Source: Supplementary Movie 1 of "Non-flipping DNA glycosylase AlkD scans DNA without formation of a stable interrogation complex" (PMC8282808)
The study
The authors track single fluorescent molecules of the DNA repair glycosylase AlkD, its structural homologue AlkF and an AlkF mutant on DNA in vitro, and analyse their movement.

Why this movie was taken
It shows example raw data for AlkD; several trajectories are joined end to end. There are no cells. Purified AlkD (Enterococcus faecalis sequence, made in E. coli) carries the dye ATTO-647N, about 50% labelled. A 12 kbp lambda DNA, itself unlabelled, is stretched in a flow cell between the coverslip and a polystyrene bead held by an optical trap. Imaging is HILO fluorescence on an EMCCD camera, recorded at 30-75 Hz. Single panel, greyscale; tracks were visualised with TrackMate. A yellow rectangle, a magenta circle and red lines are drawn on the image; the paper does not explain each one, and the large bright object at the right is not labelled. Printed clock 0.0 to 7.3 s, which may run across joined trajectories. Scale bar 1 µm.

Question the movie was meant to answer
How does the position of a single AlkD molecule change over time on stretched DNA?

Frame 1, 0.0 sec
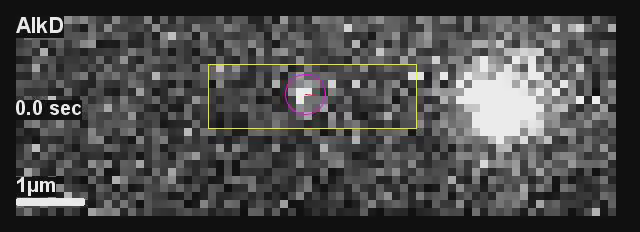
AlkD is a bacterial DNA glycosylase that, from other work, removes alkylated bases such as 3-methyladenine and 7-methylguanine; its curved stack of HEAT-like repeats cups the duplex and can excise a base without flipping it into a deep pocket. Damage is rare, so the enzyme must scan a great excess of normal DNA. Repair glycosylases generally do this by binding non-specifically and moving along the helix with thermal energy alone, by sliding in contact with it, by short hops, or both, before dissociating. The experiment isolates that search: one 12 kbp DNA, about 4 µm if fully extended, is held taut, so an enzyme's position along it can be followed over time.

Here one ATTO-647N-AlkD is probably bound to the DNA, seen as the compact spot inside the tracking circle. A free protein this small would diffuse micrometres within one exposure and blur into background, so a focused spot implies something is holding it. The DNA is unlabelled and its path must be inferred, probably along the boxed region toward the large bright object, likely the trapped bead. Unlabelled AlkD may also be bound, unseen. The track has barely begun, so one frame cannot show whether this molecule is scanning or paused.

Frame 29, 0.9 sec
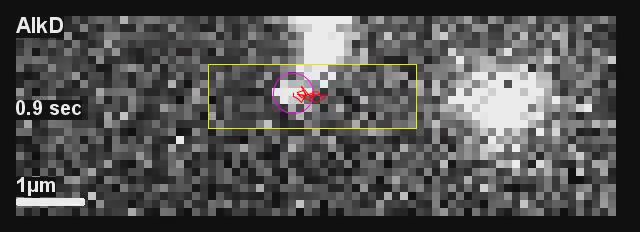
AlkD is scanning, not parked: the molecule wanders back and forth along the presumed DNA axis, as expected of thermally driven one-dimensional diffusion. It stays near its starting point for about 0.3 s, moves roughly 0.4 µm toward the bead by 0.5 s, then reverses and ends about 0.2 µm beyond its start on the other side. That range of about 0.5 µm is roughly 1,500 base pairs if the DNA is near full extension, and the molecule crosses part of it more than once, so the search is redundant.

The track spreads much less across the axis, about 0.1 µm, which probably reflects localisation error plus DNA fluctuation. This supports the inferred DNA path and argues against a tether simply wobbling sideways. Sliding and short hops cannot be separated at this resolution. The large bright body arriving beside the molecule at 0.9 s is probably a passing aggregate, and its light could bias that last position.

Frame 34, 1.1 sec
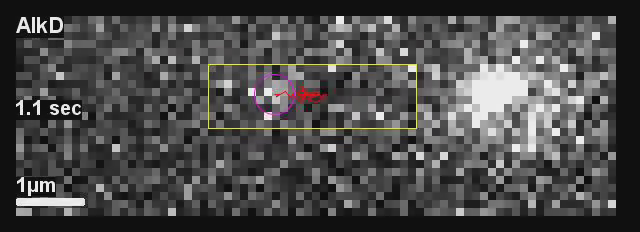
AlkD keeps scanning and enters DNA it had not yet visited in this track. It moves about 0.25 µm further from the presumed bead, most of it in roughly the first 0.1 s, then hovers with small reversals. That extends its range to about 0.75 µm, or some 2,200 base pairs if the DNA is near full extension. Such runs need no motor: a random walk sometimes takes several steps the same way before doubling back. Flow could add a bias, but the earlier excursion toward the bead argues against flow dominating.

The bright passing body is gone by mid-interval, yet the AlkD spot remains and lies still farther out, so the outward move is not just an artefact of that body's light. The bead does not shift to match, which makes whole-field drift unlikely. AlkD's signal is weak in the last frame; one dim exposure could be noise, dye blinking or motion blur, and does not show dissociation.

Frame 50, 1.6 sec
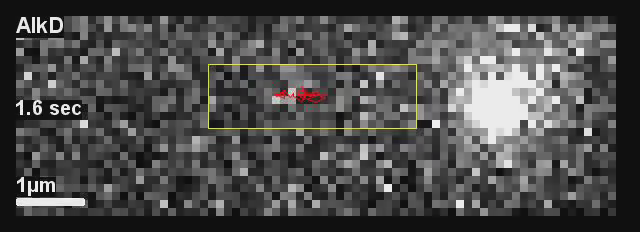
AlkD's visible search becomes intermittent and then fades: the molecule may be leaving the DNA, or its dye may be blinking, bleaching or blurring. Until 1.4 s it stays bound, with a clear spot at 1.2 and 1.3 s, so the dim exposure at 1.1 s was not dissociation. It steps back about 0.15 µm toward the presumed bead and then hovers, re-reading DNA it has already crossed, so the range stays near 0.75 µm. The spot is faint at 1.4 s and is then lost. A weak, off-axis detection at 1.5 s may be noise, but at 1.6 s a spot is found again on the axis, within about 0.05 µm of where AlkD was hovering. It is absent from the last exposure.

That return to the same place favours one bound molecule with a dim or flickering signal over early release, although another AlkD landing there, or a false detection, cannot be excluded. Release would fit weak, non-specific binding, since a freed protein diffuses out of focus within an exposure, but bleaching or a long blink would look the same and leave a dark AlkD still scanning. The bead's persistence argues against a general loss of focus or illumination. The roughly 1.6 s track is a lower limit on residence time, from one molecule.

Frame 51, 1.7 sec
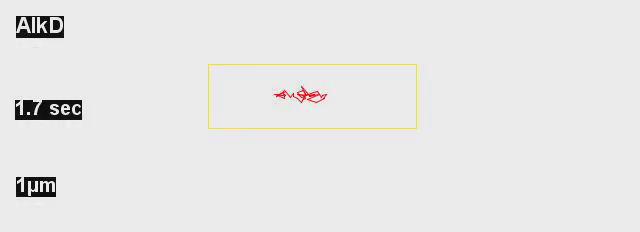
AlkD's behaviour cannot be read at this moment. The whole field is uniformly saturated, hiding protein and bead alike, and the stored path gains no new positions. No molecular event would light every pixel equally, so this is probably a blank frame inserted where two trajectories were joined, though a burst of stray light or a change in illumination could look the same.

If it is a join, the first molecule's record closes with about 0.2 s in which its spot came and went, and only a single spotless exposure lies directly before the blank. Such a short dark moment cannot distinguish release, bleaching, a blink or simple dimness, so how this binding event ended is not shown. It also means that any AlkD spot appearing next should be treated as a separate binding event, possibly on another DNA, rather than the same enzyme rebinding. The printed clock across this point would then not measure a real search or rebinding interval.

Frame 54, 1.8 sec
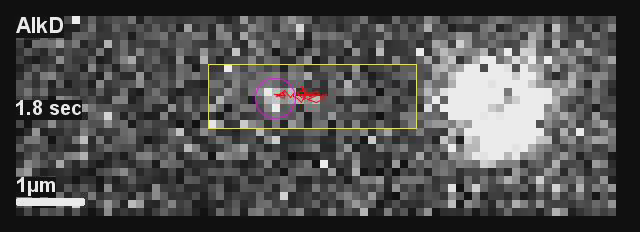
An ATTO-647N-AlkD is probably on DNA again, but whether it is scanning cannot be told from one exposure. The spot is weak, only a few bright pixels inside the returned tracking circle, and it lies on the presumed DNA axis. This fits a protein held by the helix, although noise is a large part of so dim a signal.

The bead and background are back, so the blank at 1.7 s lasted briefly, as expected of a spacer between joined recordings. The red path still has the first molecule's outline, about 0.75 µm long, so it is carried over and is not this molecule's search. The new spot sits at that path's outer end, away from the bead. That closeness does not identify it as the same enzyme: a different AlkD is likelier if this is a join, while recovery from a long dark state remains possible if it is not.

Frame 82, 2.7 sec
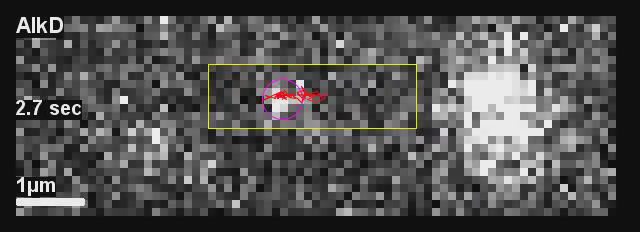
This AlkD is bound and scans a modest stretch of DNA back and forth, without the longer run seen earlier. A spot recurs in the tracking circle through almost the whole interval, so the dim signal at 1.8 s was probably a real protein. It makes an early excursion about 0.2 µm away from the presumed bead by 1.9 s, then turns and passes its starting point, reaching about 0.3 µm on the bead side by 2.1 to 2.2 s. From there it steps outward again and, from about 2.3 s, hovers within roughly 0.15 µm. The whole interval covers about 0.5 µm, or some 1,400 base pairs near full extension.

These excursions to both sides, with little movement across the axis, are what thermal one-dimensional diffusion would give, and they argue against adsorption to the coverslip. The final hovering is closer to localisation error, so AlkD may be diffusing slowly, pausing, or making small moves that cancel. Nothing here shows that a damaged base holds it.

The new path overlaps the old one, so its full 0.9 µm length is not one confirmed search. Recovery of the original molecule from a dark state remains possible.

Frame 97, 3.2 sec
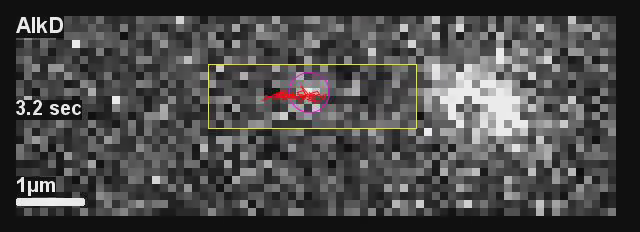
AlkD breaks out of its local scanning and moves back toward the presumed bead, which makes a lasting pause on a damaged base or attachment to the coverslip less likely. Until about 3.1 s the protein wanders within roughly 0.2 µm. It then advances about 0.4 µm over three exposures, roughly 0.1 s, and steps back about 0.1 µm by 3.2 s. The net move of 0.3 µm is some 850 base pairs if the DNA is near full extension. Slow and fast stretches both fit one diffusing molecule, though a change between tighter and looser binding is possible. The bead does not shift to match, so drift is unlikely.

A bright body passes beside the DNA at 3.0 s, just before this run. The AlkD spot is still at its old place in the exposure after the body has gone, and only then moves, through intermediate positions. One molecule diffusing is therefore likelier than a swap for a newly delivered AlkD, which cannot be excluded. The later spot is weaker, but the bead dims too, suggesting a change in focus or illumination rather than dye loss alone.

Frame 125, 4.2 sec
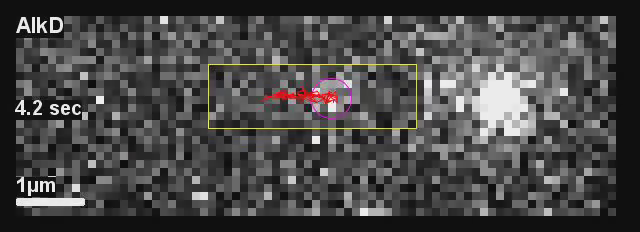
AlkD stays bound and its search reaches DNA nearer the bead than either track had covered. The protein moves about 0.25 µm toward the presumed bead by 3.4 s and extends the path roughly another 0.15 µm by 3.5 to 3.6 s. It then wanders back and forth over about 0.3 µm, stepping back at 3.9 s and inward again by 4.0 s, and is still bound at 4.2 s. These reversals still suggest thermal diffusion, not transport.

Both ends of the drawn path now come from this second track, so if it follows one AlkD throughout, its range is about 1.1 µm, some 3,200 base pairs near full extension. A swap at 3.0 s, though unlikely, would shorten that.

The tracking circle drops out for single exposures, twice at 3.4 to 3.5 s and three times at 3.9 to 4.1 s, and each time a spot is found again nearby in the next exposure. Missed detections of a dim spot are therefore likelier than repeated release and rebinding. The bead brightens only briefly, around 3.5 to 3.7 s, and is dim again by 4.2 s, so fluctuating focus or illumination probably contributes to the weak signal.

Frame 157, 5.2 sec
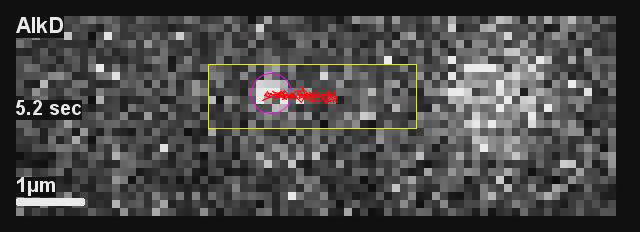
This AlkD is bound and has scanned outward, away from the presumed bead, before slowing; it is probably a new molecule in a third joined recording. A uniform blank at 4.2 to 4.3 s, like the one at 1.7 s, separates it from the second molecule, which was still visible when its record was cut. The bead returns much dimmer and more diffuse, as expected of a different bead and DNA, or a different focus.

The new spot appears near the middle of the stored path at 4.3 s, hovers, and then moves about 0.55 µm outward by 5.1 s, or some 1,600 base pairs near full extension, with little spread across the axis. This run is opposite to the second molecule's, which suits thermal diffusion better than flow along the DNA. From 4.9 to 5.2 s it stays within about 0.2 µm, mostly near localisation error, so it may be sliding slowly or pausing; the preceding run makes surface adsorption unlikely.

The exposure at 4.7 s with a large body beside the DNA is a repeat of the one at 0.7 s and reports nothing about this molecule. At 4.8 s a second bright spot lies about 1.2 µm nearer the bead for one or two exposures, perhaps another AlkD touching the DNA briefly, or a passing particle.

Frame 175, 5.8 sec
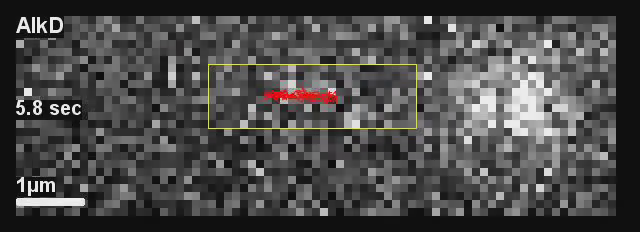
AlkD leaves its quiet stretch at the outer end and retraces the DNA it had crossed, which makes a lasting pause on a damaged base there unlikely. The protein moves about 0.1 µm toward the presumed bead by 5.4 s, then covers roughly another 0.35 to 0.4 µm by 5.7 s, with one small step back on the way. The net shift of about 0.5 µm, or some 1,400 base pairs near full extension, brings it back to where this molecule was first seen. An outward run followed by an inward one over the same DNA is what a random walk would give, and it makes this molecule's search redundant rather than directed.

The bead haze fluctuates and becomes brighter, so a small drift or focus change could contribute; however, it does not clearly shift between 5.5 and 5.7 s, when AlkD moves most.

The circle is lost for single exposures at 5.6 s and is back at 5.7 s, so those gaps were probably missed detections of a dim or blurred spot. It is missing again in the last three exposures, about 0.1 s, without a compact spot; that is too short to separate release, bleaching, blinking or motion blur.

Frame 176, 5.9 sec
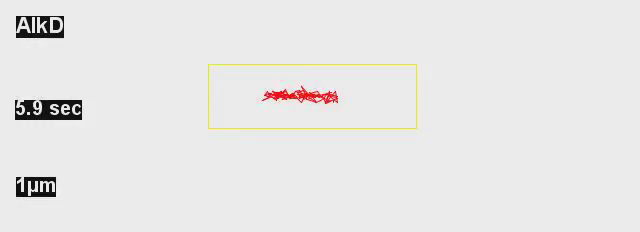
This AlkD's record has probably been cut here, with no further movement to read: the field is uniformly saturated, hiding protein and bead alike, and the stored path still spans about 1.1 µm. A third blank, like those at 1.7 and 4.2 s, strengthens the view that these are spacers between joined recordings, since a chance burst of light would be less likely to recur in the same form.

If so, the exposures without a compact spot at about 5.8 s lay near the end of this molecule's record. AlkD may have left the DNA, or its dye may have bleached or blinked. The dark stretch before this blank is only about 0.1 s, too short to exclude a blink. Tracked from about 4.3 to 5.7 s, this AlkD stayed visible for at least roughly 1.4 s, a lower limit on its residence. Any spot appearing next should be treated as a new binding event, possibly on another DNA.

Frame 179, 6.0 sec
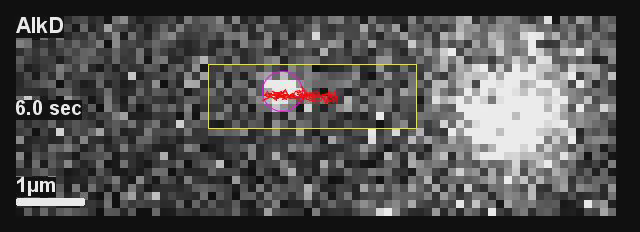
An ATTO-647N-AlkD is bound again, probably a new molecule in a fourth joined recording. The spot in the tracking circle is compact and bright, much clearer than the weak signal that opened the second record. Its light therefore stayed concentrated during this exposure, as expected of a protein held by DNA and moving little, although one frame cannot tell slow scanning from a pause or surface adsorption.

AlkD sits roughly 0.3 µm in from the outer end of the stored path, which still spans about 1.1 µm and is inherited from earlier molecules. The spot's centre lies about 0.1 µm to one side of that path; this is within localisation error, but would also fit a slightly different DNA alignment. The bead is back as a broad, bright body, so the blank was brief, again as expected of a spacer. Recovery of the previous AlkD from a dark state remains possible if it was not.

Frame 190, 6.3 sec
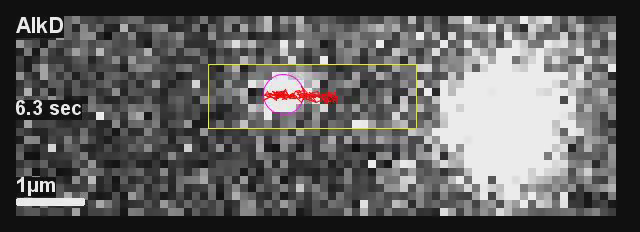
This AlkD stays bound but makes no resolvable search: for about 0.3 s it remains within roughly 0.1 µm along the DNA, near localisation error, and its steps are hardly larger than its shifts across the axis. A brief move away from the presumed bead at about 6.2 s is reversed within a few exposures. The enzyme may be sliding slowly, making small moves that cancel, or pausing in a tighter contact; surface adsorption is also possible. The third molecule also had a quiet spell, between an outward and an inward run, so this need not mean recognition of damage.

The spot becomes somewhat broader and brighter at 6.1 to 6.2 s, then compact again by 6.3 s, so a second fluorescent protein or aggregate may have passed close by without visibly displacing it. The bead brightens and broadens at about the same time without AlkD shifting to match, so a change in focus or illumination is at least as likely. The sideways offset at 6.0 s has shrunk, making localisation error its likelier cause.

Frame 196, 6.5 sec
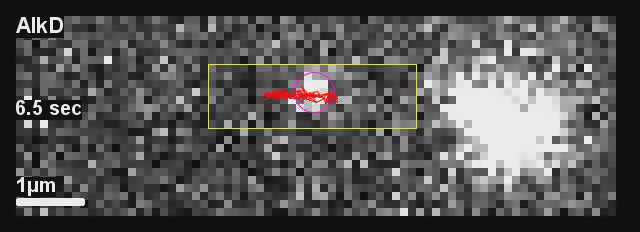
This AlkD also leaves its quiet spell and scans, so surface adsorption or a lasting pause on a damaged base is now unlikely for it. The protein moves about 0.45 µm toward the presumed bead in roughly 0.2 s, or some 1,300 base pairs near full extension, with little spread across the axis. Its steps are uneven, from near localisation error to about 0.15 µm, as expected of thermal diffusion. The bead does not shift with it, which argues against drift.

The second and third tracks also made runs toward the bead, so a weak flow bias is possible, but the first track's net outward movement, the third's outward run and the earlier reversals argue against steady transport.

AlkD's spot fades while it moves, probably from motion blur plus a focus or illumination change, since the bead also dims; by 6.5 s it is clear again. A second detection at the edge of the bead's glow at 6.4 s lasts one exposure, and similar ones came at almost the same place at 6.0 and 6.2 s, so it is probably bead light or noise and not another AlkD.

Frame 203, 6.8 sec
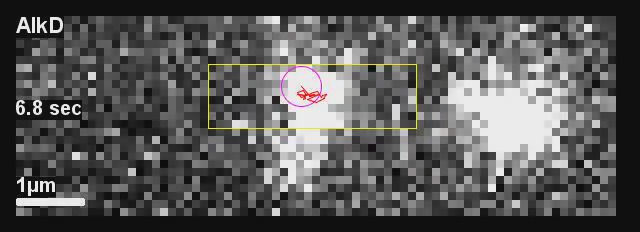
AlkD returns to local hovering after its run, re-reading DNA it has just reached. From 6.5 to 6.7 s the protein stays bound within about 0.15 µm, reversing direction several times. A run followed by hovering suits thermal diffusion better than steady flow along the DNA, and so weakens the case for a bias toward the bead. A brief pause or slower sliding would look similar.

AlkD's position at 6.8 s is unknown. A large bright body, probably a drifting aggregate, approaches the DNA from 6.7 s and now overlaps the place where the enzyme was hovering, so whether AlkD is still bound beneath it cannot be told. The circle and short path drawn in this exposure do not help, because they repeat the drawing from the first molecule's record at 0.8 s; the apparent 0.2 µm step outward and the contraction of the path are therefore not AlkD's movement. The bead stays in place, so the DNA itself has probably not been dragged far by the passing body.

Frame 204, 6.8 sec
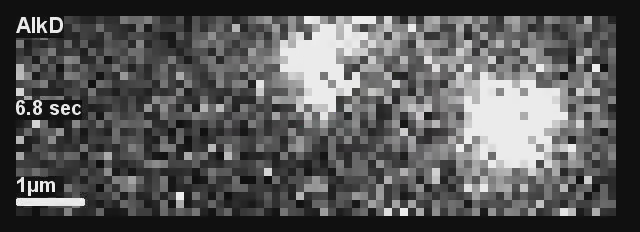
AlkD cannot be followed in this exposure: the bright body, now mostly to one side, still spreads light over the DNA where the enzyme was last hovering, so it may still be bound there, may have left, or may have gone dark. The circle, path and box are also missing, but the same single-exposure loss of all the drawing occurred at 2.3 and 5.7 s, so it is not evidence of release.

The bright body shifts at least half a micrometre across the DNA axis between these two exposures, while tracked AlkD has strayed only about 0.1 µm sideways. That supports a large, unbound aggregate passing through solution, not a protein guided by the helix. The bead stays in place, arguing against drift. A collision that knocked AlkD off cannot be excluded, but nothing here shows one.

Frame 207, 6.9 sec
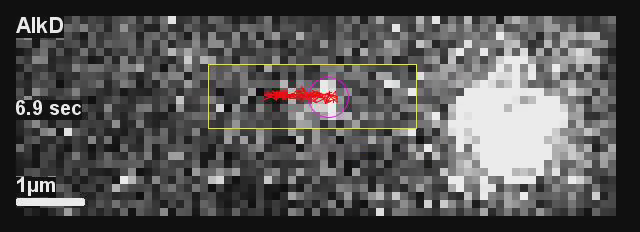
AlkD is bound and moving again once the bright body has gone, so the passing aggregate probably did not knock it off. A compact spot reappears on the DNA axis within about 0.1 µm of where the enzyme was hovering before it was hidden, then steps about 0.2 µm toward the presumed bead over the next few exposures, with little movement across the axis. These short steps fit continued one-dimensional diffusion, although two in the same direction cannot show a bias. The bead brightens without a matching shift, which argues against drift.

The same molecule is likeliest, since the spot also returns with about the brightness it had before, but a swap with another AlkD while the view was blocked, or an unmarked join, cannot be excluded. The circle and box return, and the stored path is back to about 1.1 µm. AlkD remains inside that path, so it shows no new range.

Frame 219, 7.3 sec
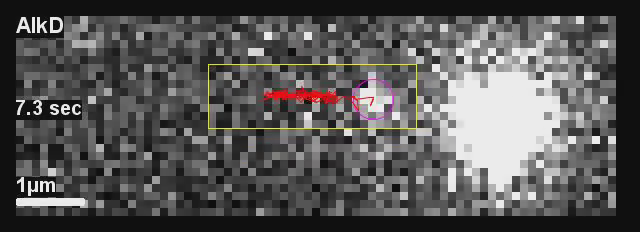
AlkD scans past the inner end of the stored path, onto DNA nearer the bead than any earlier track reached. It advances about 0.4 µm by 7.0 s, hovers with a small reversal until about 7.2 s, then jumps roughly 0.25 µm and stays near there. The net shift of about 0.65 µm is some 1,900 base pairs near full extension, and the new path is a thin line because this stretch has been crossed essentially once. If one molecule has been followed since 6.0 s, its range is about 1.4 µm, some 4,100 base pairs.

The run-and-hover pattern still fits thermal diffusion, but this molecule and the second have both ended well toward the bead, so a weak flow bias in those records is possible. The first molecule's net outward shift and the third's outward run and return argue against a bias common to all four.

The 0.2 µm sideways step at 7.0 s soon reverses, probably through DNA fluctuation or localisation error. The spot is dim during the run and bright again from 7.1 to 7.2 s, but no brighter than at 6.0 to 6.3 s, so motion blur or focus explains it without a second AlkD. At the final printed time AlkD is still visibly bound, so its roughly 1.3 s residence is a lower limit.

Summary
AlkD searches for rare alkylated bases by binding DNA non-specifically and moving along it, probably driven by thermal energy, until it dissociates. ATTO-647N-AlkD appears as a spot moving along an unlabelled DNA whose path is inferred. The movie joins four recordings, separated by uniform blanks at 1.7, 4.2 and 5.9 s.

The first AlkD wandered both ways over about 0.75 µm; its spot became intermittent from 1.4 s and was last found at 1.6 s. The second made excursions of about 0.5 µm from 1.8 to 3.0 s, then moved toward the presumed bead, reaching a range of about 1.1 µm by 4.2 s, when it was still bound. The third appeared at 4.3 s, ran about 0.55 µm away from the bead by 5.1 s, hovered, and returned to its starting point by 5.7 s. The fourth hovered at 6.0 to 6.3 s, ran inward, was briefly hidden near 6.8 s by a probable aggregate, and ended nearest the bead at 7.3 s, still bound, after covering about 1.4 µm. No base recognition or excision could be seen. The exposure at 4.7 s repeats the one at 0.7 s, and the circle and path drawn at 6.8 s repeat those of 0.8 s, so neither reports AlkD's movement.

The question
AlkD's position changes irregularly: it hovers within about 0.1 to 0.2 µm between runs of roughly 0.25 to 0.55 µm lasting tenths of a second. Reversals and revisits are clearest from 0.0 to 1.4 s, 1.8 to 2.3 s and 3.2 to 4.2 s, and in the third molecule's out-and-back search from 4.3 to 5.7 s. Movement is mostly along one axis, with a spread of only about 0.05 µm across it.

The movie answers the question partly. It shows mobile, bound AlkD, consistent with one-dimensional diffusion at very roughly 0.05 to 0.15 µm²/s. Four short tracks give only that order of magnitude, and cannot separate sliding from short hops or exclude a weak bias. Residence is at least 1.3 to 2.4 s for each molecule. The red path pools several molecules, so its full length is not one search.

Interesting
1. AlkD alternates quiet spells with runs, in the second to fourth tracks. It may switch between tighter and looser DNA contact, but simulated random walks with a single diffusion coefficient gave an equally uneven spread of displacements. Confidence in two states is low. Compare one- and two-state diffusion models over many tracks, vary salt to expose hopping, and mutate DNA-contacting residues.

2. Net movement is toward the bead in two of four tracks, by about 0.9 and 1.3 µm; one track ended about 0.3 µm outward and one returned to its start. Summed over all four, this is within what unbiased diffusion could give, but the fourth molecule's shift is rather large for its duration. Weak flow, bead-related drift or chance could cause this; active transport is unlikely because no energy source is described and reversals occur. Confidence in a true bias is low. Reverse or stop the flow, track the bead, and compare mean displacement.

3. The fourth AlkD's spot is brighter than the others throughout and broadens at 6.1 to 6.2 s, and a second bright spot lay about 1.2 µm from the third AlkD at 4.8 s for one or two exposures. Two AlkDs may sometimes share the DNA, which would bear on whether they block or pass each other. Focus changes, stronger illumination (the bead is also brightest in the fourth record) or passing particles are at least as likely. Confidence is very low. Mix AlkD carrying two different dyes and look for co-movement, or count bleaching steps.

